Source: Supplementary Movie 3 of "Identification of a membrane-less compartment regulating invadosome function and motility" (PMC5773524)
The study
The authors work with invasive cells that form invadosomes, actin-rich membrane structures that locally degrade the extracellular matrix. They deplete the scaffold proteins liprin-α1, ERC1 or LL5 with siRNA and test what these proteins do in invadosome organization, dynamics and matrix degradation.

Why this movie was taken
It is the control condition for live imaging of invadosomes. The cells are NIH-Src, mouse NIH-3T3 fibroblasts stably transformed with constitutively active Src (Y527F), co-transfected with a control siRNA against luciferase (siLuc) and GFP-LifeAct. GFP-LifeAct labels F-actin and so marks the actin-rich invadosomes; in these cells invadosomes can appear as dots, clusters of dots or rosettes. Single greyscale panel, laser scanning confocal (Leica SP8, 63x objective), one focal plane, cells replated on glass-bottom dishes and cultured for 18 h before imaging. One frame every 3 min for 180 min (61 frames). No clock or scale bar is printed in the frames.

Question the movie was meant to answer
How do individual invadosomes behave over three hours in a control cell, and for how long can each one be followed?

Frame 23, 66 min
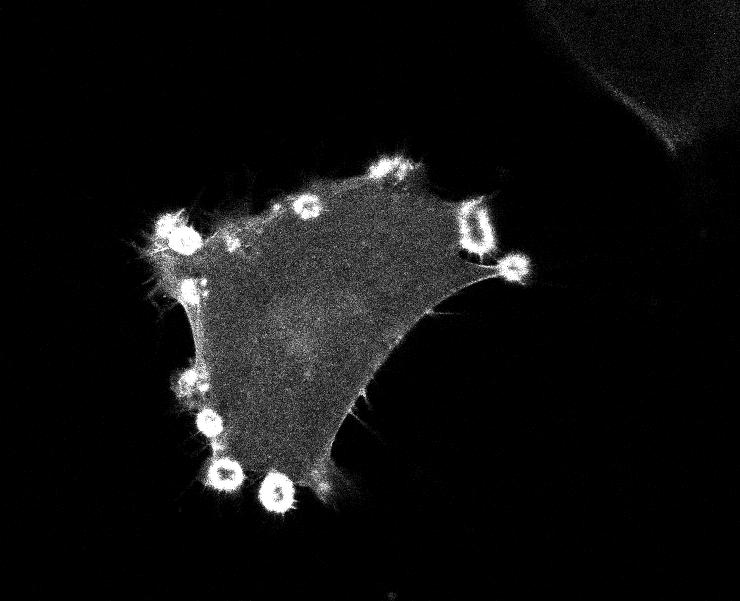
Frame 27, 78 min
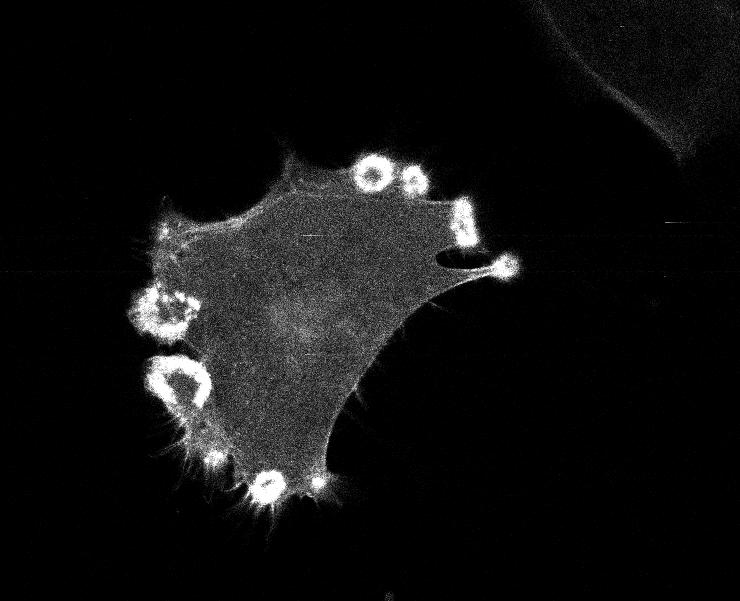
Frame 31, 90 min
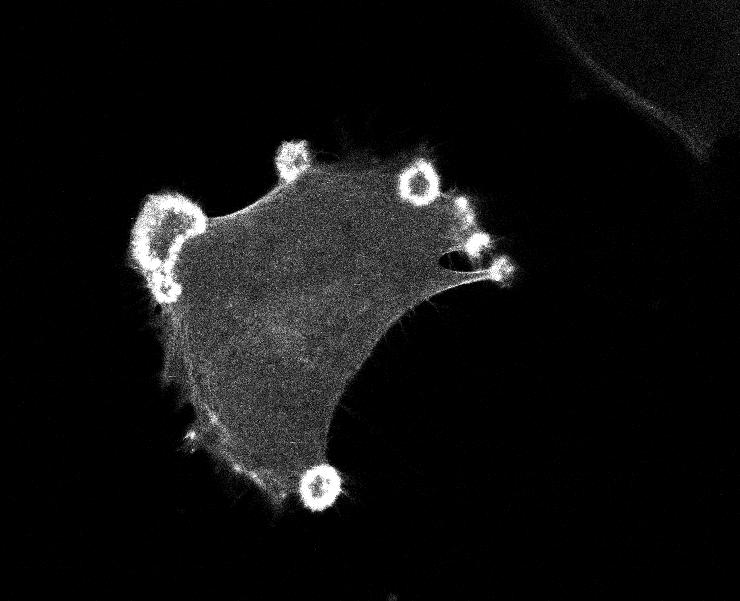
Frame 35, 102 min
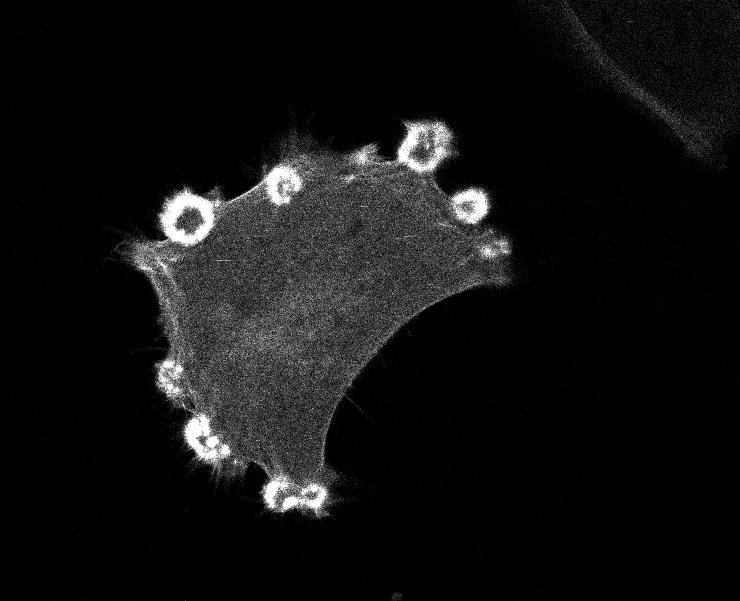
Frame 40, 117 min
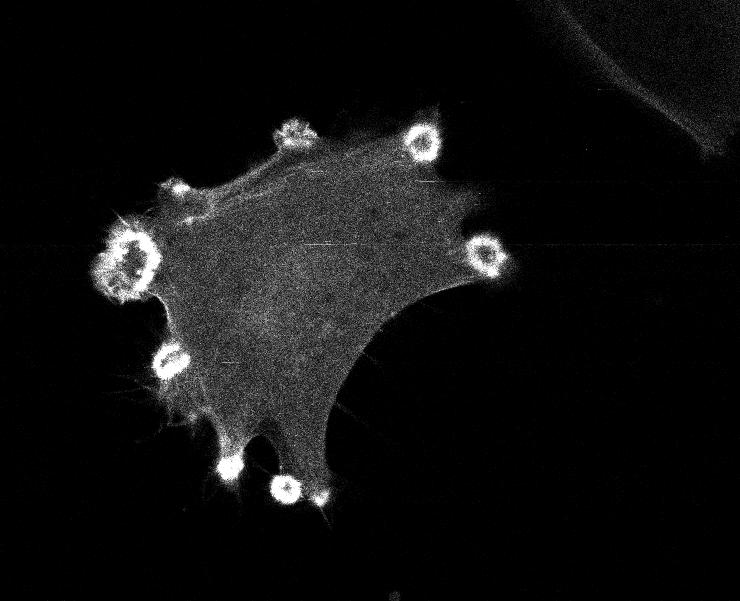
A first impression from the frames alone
The cell translocates, and invadosome behaviour may follow its front-rear axis: large and unstable at the front, small and persistent behind. Seen: after the tail retracts (54 min), both the left margin and the tail-base ring shift leftward by more than a ring width by 180 min, and the upper margin moves upward. A fixed speck below the cell stays put, which argues against stage drift. Over this period the left and upper-left sites form the largest arches and fail within 3 to 6 min, whereas the tail-base ring stays small and rounded from 144 to 180 min. Inference: the notes treat turnover as local to each site, but position along a migration axis (adhesion age, Rac/Rho balance, tension) could set whether a rosette expands and fails or stays compact. Established: migrating fibroblasts have different protrusion and contractility at front and rear. The small right-hand rings that also turn over count against a strict rule.

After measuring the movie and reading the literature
Invasive actin rings: bigger at one cell's front
In one crawling Src-transformed fibroblast, the matrix-digesting actin rings grew about twice as large on the advancing side as on the trailing side and moved faster there while the cell crawled, but whether they also lived shorter lives is not settled and whether this follows cell polarity in general was not tested.

What cannot be answered comes first. A rule linking invadosome behaviour to the migration axis needs several cells, a turning cell and a polarity reversal. There is one cell with one nearly constant axis, and neither other movie can stand in for a replicate. One test that could be run went against a steering role: rosette imbalance does not predict the next 9-18 min of movement.

The cell does crawl. Its body moves 84 px left and 95 px up after the tail lets go, near 19 µm, while a border speck stays almost still and the neighbour's edge moves the other way.

Rosette size differs by side. Of 31 late front tracks, 26 exceed the rear median maximum area; 3 of 16 rear tracks exceed the front median. All nine tracking settings agree, and local cell width does not explain it. One of six time blocks shows no gradient. The difference is already there before the tail releases, in 6 of 6 early front tracks, so the translocation did not create it.

Speed behaves differently. During translocation, front rosettes shift 12.9 px per 3 min against 4.2 behind, and 7.3 against 3.5 when matched for size and free of area jumps. Before translocation the matched speeds are equal, 3.5 and 3.7, though from four tracks a side.

Lifetime is not settled. Kaplan-Meier medians are 12 and 36 min, but log-rank z runs from 1.3 to 3.0 with the linking rule, is 1.7 without the tail sector and near zero early; short tracks are as common behind as in front. Frame-to-frame overlap of size-matched rosettes is equal. Of the 12 largest rosettes, 8 end within 6 min of their peak, yet the 90-min arch reshapes rather than vanishes. The late tail-base ring is compact but is a successor to the one present at 54 min.

The paper shows this cell in Fig. 4A and pools persistence in Fig. 4B; in the main figures and the supplement parts I read, nothing is split by front and rear.

The nearest known result is macrophage podosomes, large and dynamic at the leading edge and small within; Src-fibroblast rosettes are known to grow, bend and split at the periphery. What is left is an extension to whole rosettes in one fibroblast. Rac/Rho, adhesion age and tension remain untested inference.

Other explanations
(1) Size-dependent instability: big rosettes bend, merge and split wherever they are (about 50% for the lifetime part; compatible with the best reading). FOR: overlap falls with area (rho -0.25), size-matched overlap equal, fission begins at twice the size of disassembly in Src fibroblasts. AGAINST: size-matched late speed and area jumps still differ (9.7 vs 4.1 px; 52% vs 15%), site survival 0.86 vs 0.97, residual overlap effect -0.16.
(2) Geometry: narrow rear tips limit ring size (about 25%). FOR: rear rings on stalks; body coverage tracks angle (rho 0.56). AGAINST: coverage alone does not predict area (rho 0.07) and the angle effect survives it.
(3) Local difference on one side of one cell, such as substrate or the neighbour (about 25%). FOR: one cell, one axis, size gradient precedes tail release. AGAINST: late onset of the speed gap does not suit a fixed substrate cause.
(4) Artefact (about 5% size, 15% speed, 40% lifetime). AGAINST: speck and neighbour, tracking sweep, merge-free steps. FOR: merged masks inflate centroid steps (47% of front vs 22% of rear late steps have an area jump); log-rank z depends on linking.

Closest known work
Nearest: PMC5802837 (opened): macrophages have larger, highly dynamic precursor podosomes at the periphery and leading edge and smaller successors in the inner region. Same: large and dynamic in front, small behind. Differs: single podosomes, macrophages, partly periphery against interior. Left as new: the same contrast for whole rosettes around the rim of 1 Src-transformed fibroblast, with size sorted before the speed gap appears.
PMC5765046 (opened): SrcY527F NIH3T3 rosettes enlarge, become concave and split, fission starts near 80 µm², twice the size at disassembly; fissioning ones are more motile; outward membrane extension suggested as the pull. Same: large mobile rosettes at the edge. Differs: periphery against centre, no front-rear comparison in the passages read.
PMC3037472 (opened): podosomes form at the front of a cluster and dissolve at its back in migrating myeloid cells. Differs: cell type, no rosette size.
PMC4382279 (opening of abstract only, a check, not opened): invadosome stability in SrcY527F fibroblasts; no polarity comparison in what I saw.

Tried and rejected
Centroid-distance linking breaks fast front rosettes; replaced by overlap linking and a sweep. Translocation creates the size gradient: rejected, present before it. A constant front-rear speed gap: rejected, size-matched early speeds are equal. Shorter front lifetime as a firm claim: dropped. Rosette mass steers the next movement: no effect. Stalk geometry explains size: not supported. One tail-base ring drives the size result: rejected. Movies 1 and 2 as replicates: unsuitable. Rosette brightness: not claimed, pixels saturate.

